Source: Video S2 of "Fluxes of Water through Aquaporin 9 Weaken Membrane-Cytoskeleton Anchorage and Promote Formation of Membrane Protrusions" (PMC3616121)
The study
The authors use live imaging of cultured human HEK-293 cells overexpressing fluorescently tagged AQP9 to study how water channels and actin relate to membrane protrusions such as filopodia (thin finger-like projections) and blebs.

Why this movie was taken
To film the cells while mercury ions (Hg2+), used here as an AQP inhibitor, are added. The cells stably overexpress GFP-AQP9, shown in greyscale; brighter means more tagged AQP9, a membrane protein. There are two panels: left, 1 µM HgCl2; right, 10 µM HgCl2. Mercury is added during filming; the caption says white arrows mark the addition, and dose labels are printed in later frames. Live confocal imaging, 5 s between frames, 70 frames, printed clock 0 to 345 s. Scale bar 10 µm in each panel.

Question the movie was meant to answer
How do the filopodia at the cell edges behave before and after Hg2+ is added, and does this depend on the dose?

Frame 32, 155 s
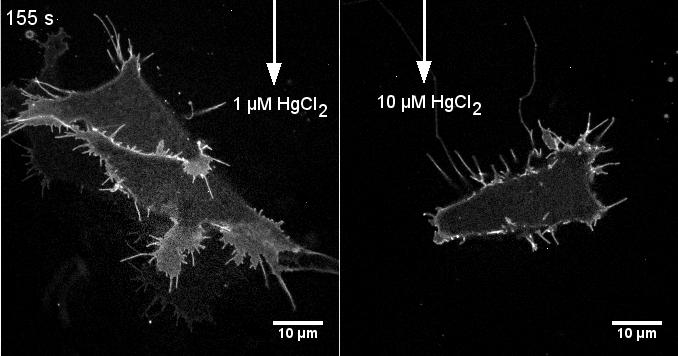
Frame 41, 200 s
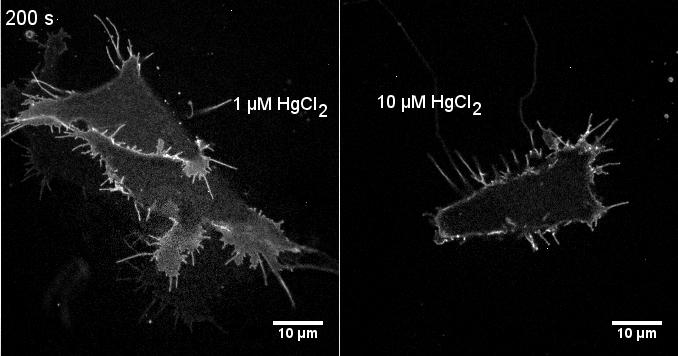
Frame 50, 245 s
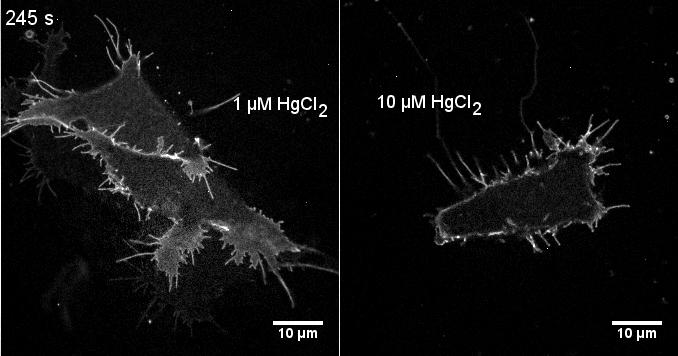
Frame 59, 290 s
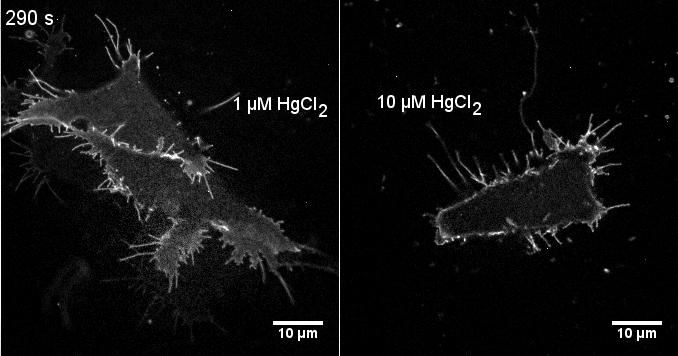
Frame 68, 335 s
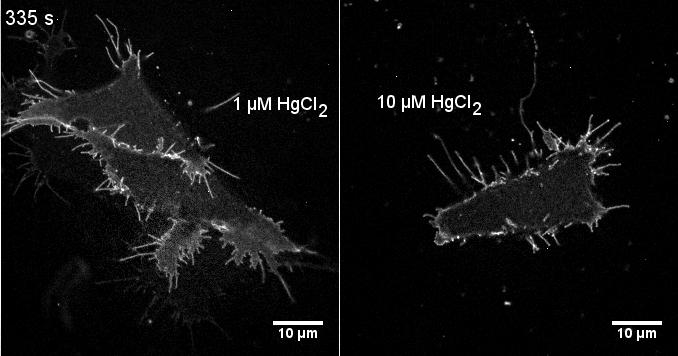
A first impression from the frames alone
Filopodia freeze in place instead of retracting. Seen: after about 155-180 s most filopodia keep their length, angle and even small bends to 345 s, although this edge had been remodelling. Established: a filopodium that loses only tip assembly should shorten while retrograde flow continues. Inference: assembly and rearward flow or disassembly are both halted, as if the actin were locked, for example by thiol modification of myosin, cofilin or actin, by crosslinking, or by energy loss. Loss of water flow through AQP9 alone does not obviously predict this.

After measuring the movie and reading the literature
Mercury stops cell fingers moving; they stay put
In the one cell filmed with 10 µM mercury, the finger-like projections and cell edge stop growing, shrinking and swinging within about 10 seconds and mostly hold their places for three minutes, an arrest the authors already report for this movie but whose cause the movie cannot show.

No test that would identify the cause can be run here: there is no actin marker in mercury, no AQP9-free cell, no thiol rescue, and no mercury-free addition filmed over the same minutes. What can be judged is movement.

Before mercury, the lone cell in the 10 µM panel keeps rearranging its edge: spikes merge, split, swing and withdraw. Within two or three frames of the arrow this largely stops. Of the small sites along its edge and filopodia, 22 of 58 kept their pattern over 135 s before mercury and 52 of 55 after. New area per minute falls from 14% to 4% and vacated area from 12% to 3%, so withdrawal stops as well as growth. The first reader's observation is right, for one cell. The 1 µM group slows too, from 31 of 77 unchanged sites to 62 of 76.

Not everything agrees. Outline changes briefly around addition, and the panel dims by nearly half. Dimming early frames artificially does not make them look stable, and debris drifting past shows filming continued. Automatic endpoint matching gave the opposite answer, 3 of 13 tips held against 5 of 10 before, but its overlay shows tips placed partway along dim shafts. A few spikes swing or lengthen, and one distal fibre is lost.

Video S1 gives references, one cell per treatment. Cytochalasin D and jasplakinolide cells become nearly still (51 of 51 and 67 of 75 sites). The PBS cell also becomes steadier, 13 of 35 to 24 of 32, though its area turnover stays above that in mercury. Handling or time on the stage is therefore a live rival.

Why would withdrawal stop? In growth cones, blocking turnover lets the edge retract through myosin II unless myosin is inhibited first. Lack of retraction here hints that pulling or disassembly is also lost, and mercury binds many thiols. The paper's own count shows that 70% and 50% of filopodia still swelled with water at 1 and 10 µM mercury, so water entry was only partly blocked. Both points are inference. AQP9 block remains possible.

The paper already says dynamics fell instantly at 1 µM and disappeared at 10 µM in this movie. It does not plot this or mention retention, and it counts fewer filopodia after longer mercury treatment, so the held state may be temporary. Searches found no other instant mercury arrest. The finding is a known arrest with one added detail, and a caution about reading it as a water-channel effect. The deciding experiment is mercury on AQP9-free cells with labelled actin, beside HTS13286 and a thiol rescue.

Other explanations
1. AQP9 block itself (authors' framing), about 20%. For: Hg is their AQP inhibitor; more sites hold at 10 than at 1 µM. Against: withdrawal stops too; block of swelling is only partial at these doses. I saw no test of filopodial motility under HTS13286.
2. Addition shock, temperature, light or time on stage, about 20%. For: both panels change at addition; S1's PBS cell rises from 13 of 35 to 24 of 32 unchanged sites and its gain halves. Against: in PBS gain stays higher (0.075 per 60 s against 0.044), the Hg change is step-like within two or three frames. S1 was filmed 10 min after addition and is not confocally matched, so it does not exclude this rival.
3. Assembly and rearward flow in balance at fixed length, about 5%. Against: bends and sideways positions also hold. Not excluded without actin.
4. Imaging artefact, about 5%. For: dimming and a change in outline coincide with addition; the S3 KRG panel also dims (26 to 19). Against: dimmed-frame control, drifting debris, sharp spikes.

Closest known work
PMC3616121 (opened): same movie; arrest stated. Left as new: that withdrawal also stops and projections hold place, with counts. 
PMC3281045 (passages opened): in Aplysia growth cones jasplakinolide slows retrograde flow exponentially, yet the edge retracts unless myosin II is inhibited. Same: turnover arrest; differs: drug, cell, and retraction. 
PMC10340331 (passages opened): thiol reagents block AQP1 and AQP9, with sites beyond Cys213, and reducing thiols reverse it; no filopodia in the passages read. 
PMC2034605 (opened, but my search words had no match): not used. 
PMC12297405 (search opening only, not opened): thiol oxidation and cytoskeletal remodelling. 
Searches in checks returned no other report of instant Hg arrest of filopodia; they cover only titles and abstracts of open papers.

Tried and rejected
Dimming as the cause of apparent stability: not supported by the dimmed-frame control. Repeated frames: rejected. Drift: about 1 px in the 10 µM panel and up to 2.8 px in the 1 µM panel, corrected. Arrest limited to 10 µM: rejected, 1 µM slows too. Arrest before the arrow at 10 µM: not seen in the 20 s correlation. Failed measures: line-based tip tracking, lag-5 s turnover, skeleton-endpoint matching, which came out against the freeze but mislocated tips. The site threshold of 0.7 was set before that run and only one threshold pair was tried. First S1 comparison crashed and was rerun.

